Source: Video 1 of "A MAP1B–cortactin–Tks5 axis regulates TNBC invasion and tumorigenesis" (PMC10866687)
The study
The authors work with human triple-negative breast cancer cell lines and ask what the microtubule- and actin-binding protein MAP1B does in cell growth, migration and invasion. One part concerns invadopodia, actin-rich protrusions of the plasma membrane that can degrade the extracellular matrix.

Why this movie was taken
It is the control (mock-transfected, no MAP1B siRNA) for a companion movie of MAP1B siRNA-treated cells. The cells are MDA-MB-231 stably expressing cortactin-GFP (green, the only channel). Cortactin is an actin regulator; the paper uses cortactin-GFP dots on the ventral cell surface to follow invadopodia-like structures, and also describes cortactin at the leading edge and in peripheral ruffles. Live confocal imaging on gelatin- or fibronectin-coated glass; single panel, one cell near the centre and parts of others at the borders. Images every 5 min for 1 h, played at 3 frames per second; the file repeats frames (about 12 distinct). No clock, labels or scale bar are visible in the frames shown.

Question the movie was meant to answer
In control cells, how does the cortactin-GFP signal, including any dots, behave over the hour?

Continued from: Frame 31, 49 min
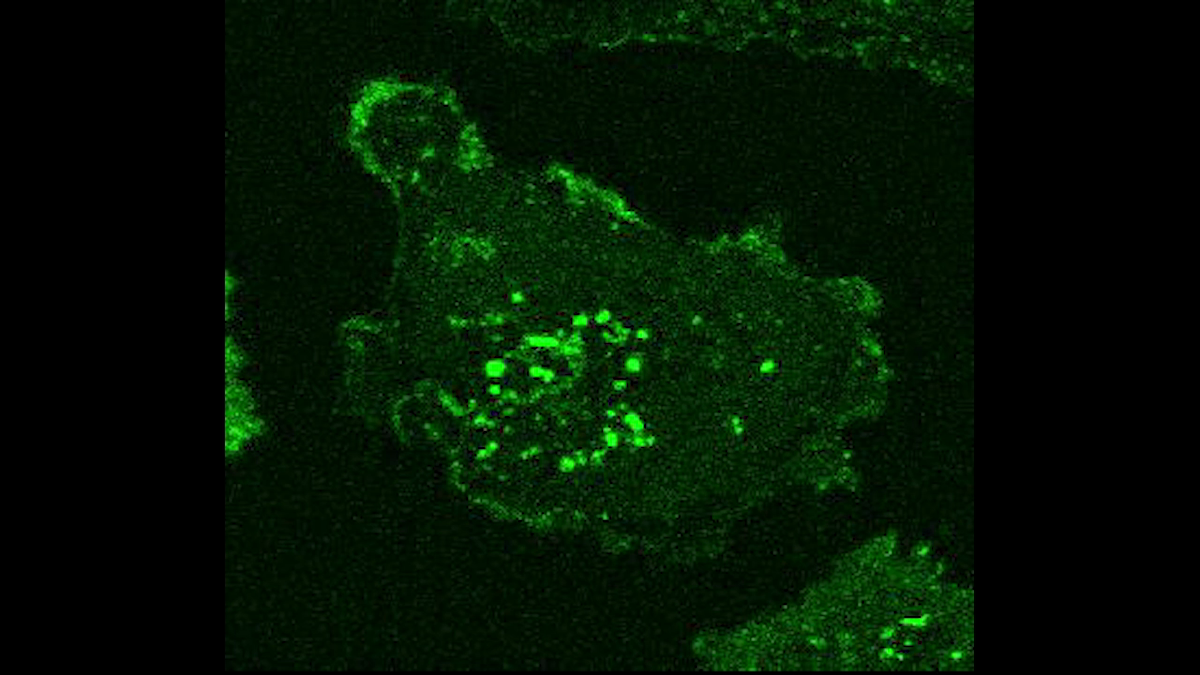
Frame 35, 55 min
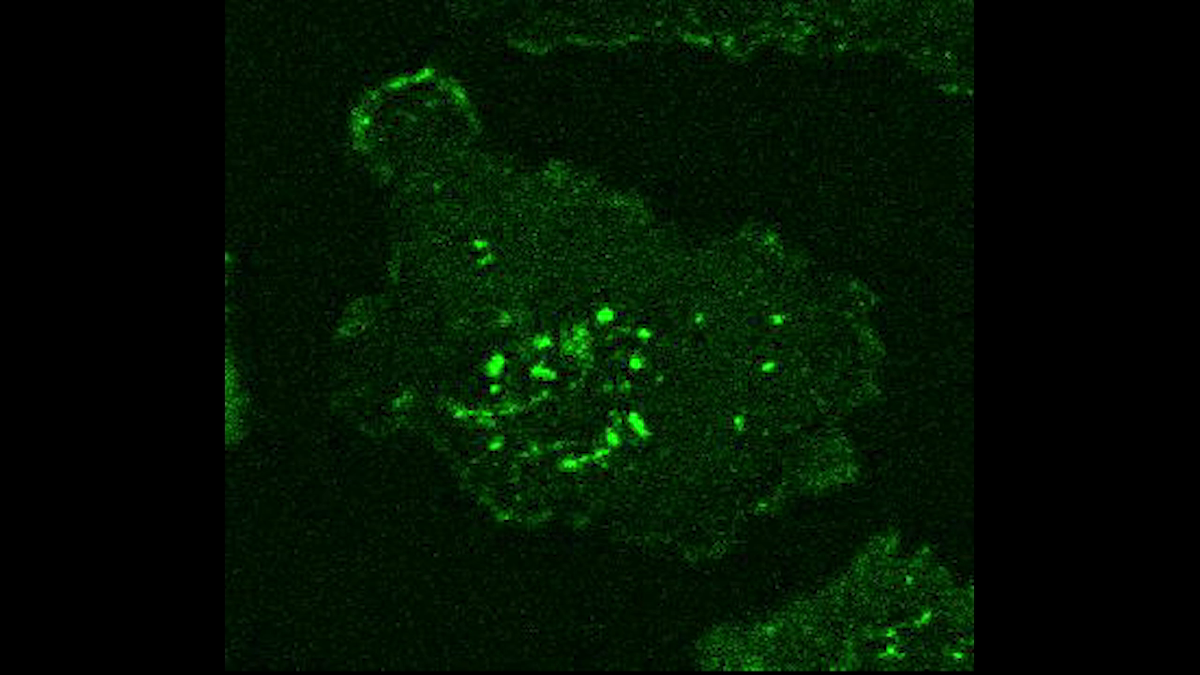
The cell quiets branched-actin assembly along most of its margin and loses part of its ventral population. The solid upper-edge band fades to a diffuse trace without clear retraction, cortactin weakens along the lower lobe and far side, and the rim stands less above the cytosol than at any earlier time. Only the upper-left fan keeps a distinct rim, thinner but pushed slightly outward. The far lower corner refills as a faint sheet, so its retreat was also temporary. The upper neighbour's edge brightens slightly, but two other neighbours dim, so bleaching or a focus change may deepen the apparent quiet.

Ventrally, detectable puncta fall by about a third, including two that brightened at 49 min at the cleft cluster's upper border, while several neighbours persist. On the far side a bright punctum returns at the upper position, vacated at 32 min and only faintly occupied at 39 min, so the cell probably reuses this site. A diffuse patch below the fan gives way to two compact dots. Along the closed cleft, short arcs and dots resolve into a curved strand, perhaps an overlapping lobe edge, a membrane fold or linked actin sites.

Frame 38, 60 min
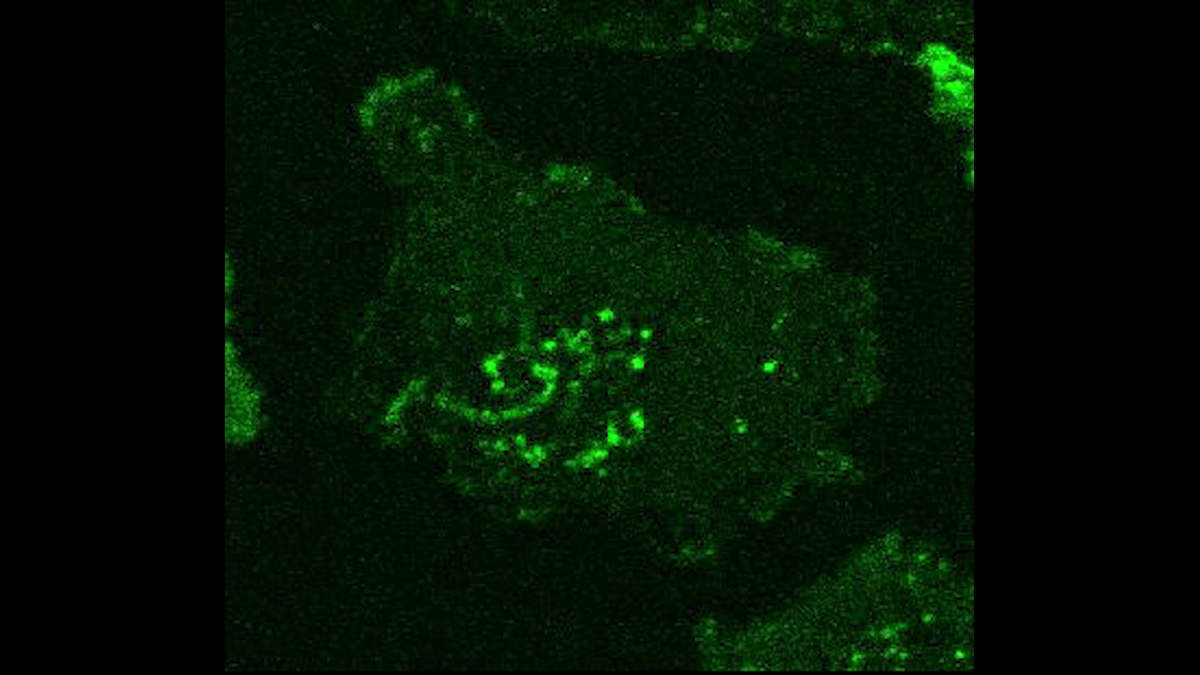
The cell empties its most recently filled ventral cortactin sites while its longest-lived ones stay. The upper far-side punctum that returned at 55 min is reduced to a faint streak, and both compact dots below the fan are gone, so these fillings were brief. The other two far-side sites hold position, the lower one dimmer, as do several dots in the cleft cluster. Loss beside persistence again favours local actin disassembly, although the whole cell is slightly dimmer.

Along the line where the cleft closed, the curved strand strengthens and hooks up to meet a neighbouring patch, and a bright streak appears beyond its outer end at the lower corner of the lobe above. A continuous strand in this place suggests an overlapping lobe edge or membrane fold more than a row of separate ventral sites, though actin linking sites remains possible.

At the margin, the fan's rim weakens and pulls in slightly, and cortactin gathers modestly along the upper edge. A strongly labelled ruffle appears at the upper right, beside or on the upper neighbour.

Over the hour, this control cell combines persistent, refillable and transient ventral sites with shifting protrusion and the closure of a deep cleft. Matrix degradation remains untested.

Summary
This MDA-MB-231 cell keeps cortactin-GFP in two actin systems: anchored ventral puncta and a changeable margin. At the margin, cortactin-rich rims and ruffles, probably Arp2/3-driven, form and fade within one or two intervals. They alternate between the cleft lobes (23–32 min), far side (39 min) and upper side (49 min) without one dominant front. Two changes last: the upper-left protrusion grows into a fan from 16 min, and the deep cleft closes, its banks touching by 28 min and its unlabelled gap falling from about half of the cleft zone to about an eighth by 32 min.

Ventrally, several cleft-cluster dots and one far-side punctum stay near their starting positions throughout. The lower far-side site dims and refills three times (16, 28 and 44 min). The upper far-side site is lost at 32 min and fills again at 55 min in the same place; a third site is lost by 28 min for good. By 55–60 min marginal cortactin is weak and puncta are fewer, partly perhaps through bleaching or focus, while the cluster remains.

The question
In this control cell, cortactin-GFP dots are numerous and largely fixed in place, but their intensity and lifetime vary. About seven in ten typically have a counterpart at the same place in the next image, against fewer than two in ten expected by chance. Some last the hour, some dim and refill, and others last only one or two intervals. The brightest dots reach the display ceiling, so their changes may be underestimated. Edge cortactin reorganises throughout.

The movie answers the descriptive question clearly for this cell, but only partly for control cells in general. In the companion movie, the MAP1B siRNA-treated cell has fewer bright compact dots and they recur less often at the same place, but this compares one cell of each kind. Five-minute sampling can miss events or confuse adjacent sites. The movie cannot show matrix degradation or prove invadopodial identity.

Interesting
1. Ventral sites may be reusable. The lower far-side site refills repeatedly, and the upper site, empty at 32 min, holds a bright punctum again at 55 min. A residual adhesion or scaffold could re-nucleate actin. Confidence is good for refilling, moderate for reuse, since only one emptied site clearly returned. Faster TIRF imaging with TKS5, paxillin and labelled gelatin would test this.

2. A curved cortactin strand at 55–60 min lies along the line where the cleft closed. It could be a seam between overlapping lobes, a membrane fold, or actin joining ventral sites. Its place favours a seam or fold; its identity is uncertain. A membrane dye, F-actin marker and z-stacks would distinguish these.

3. The upper-left protrusion stays extended when its cortactin falls at 11 min and when its rim fragments at 39 min. Adhesions or microtubules may hold it while branched assembly pauses. The persistence is clear, the mechanism a guess. Imaging paxillin and microtubules during acute Arp2/3 inhibition or microtubule depolymerisation would test it.

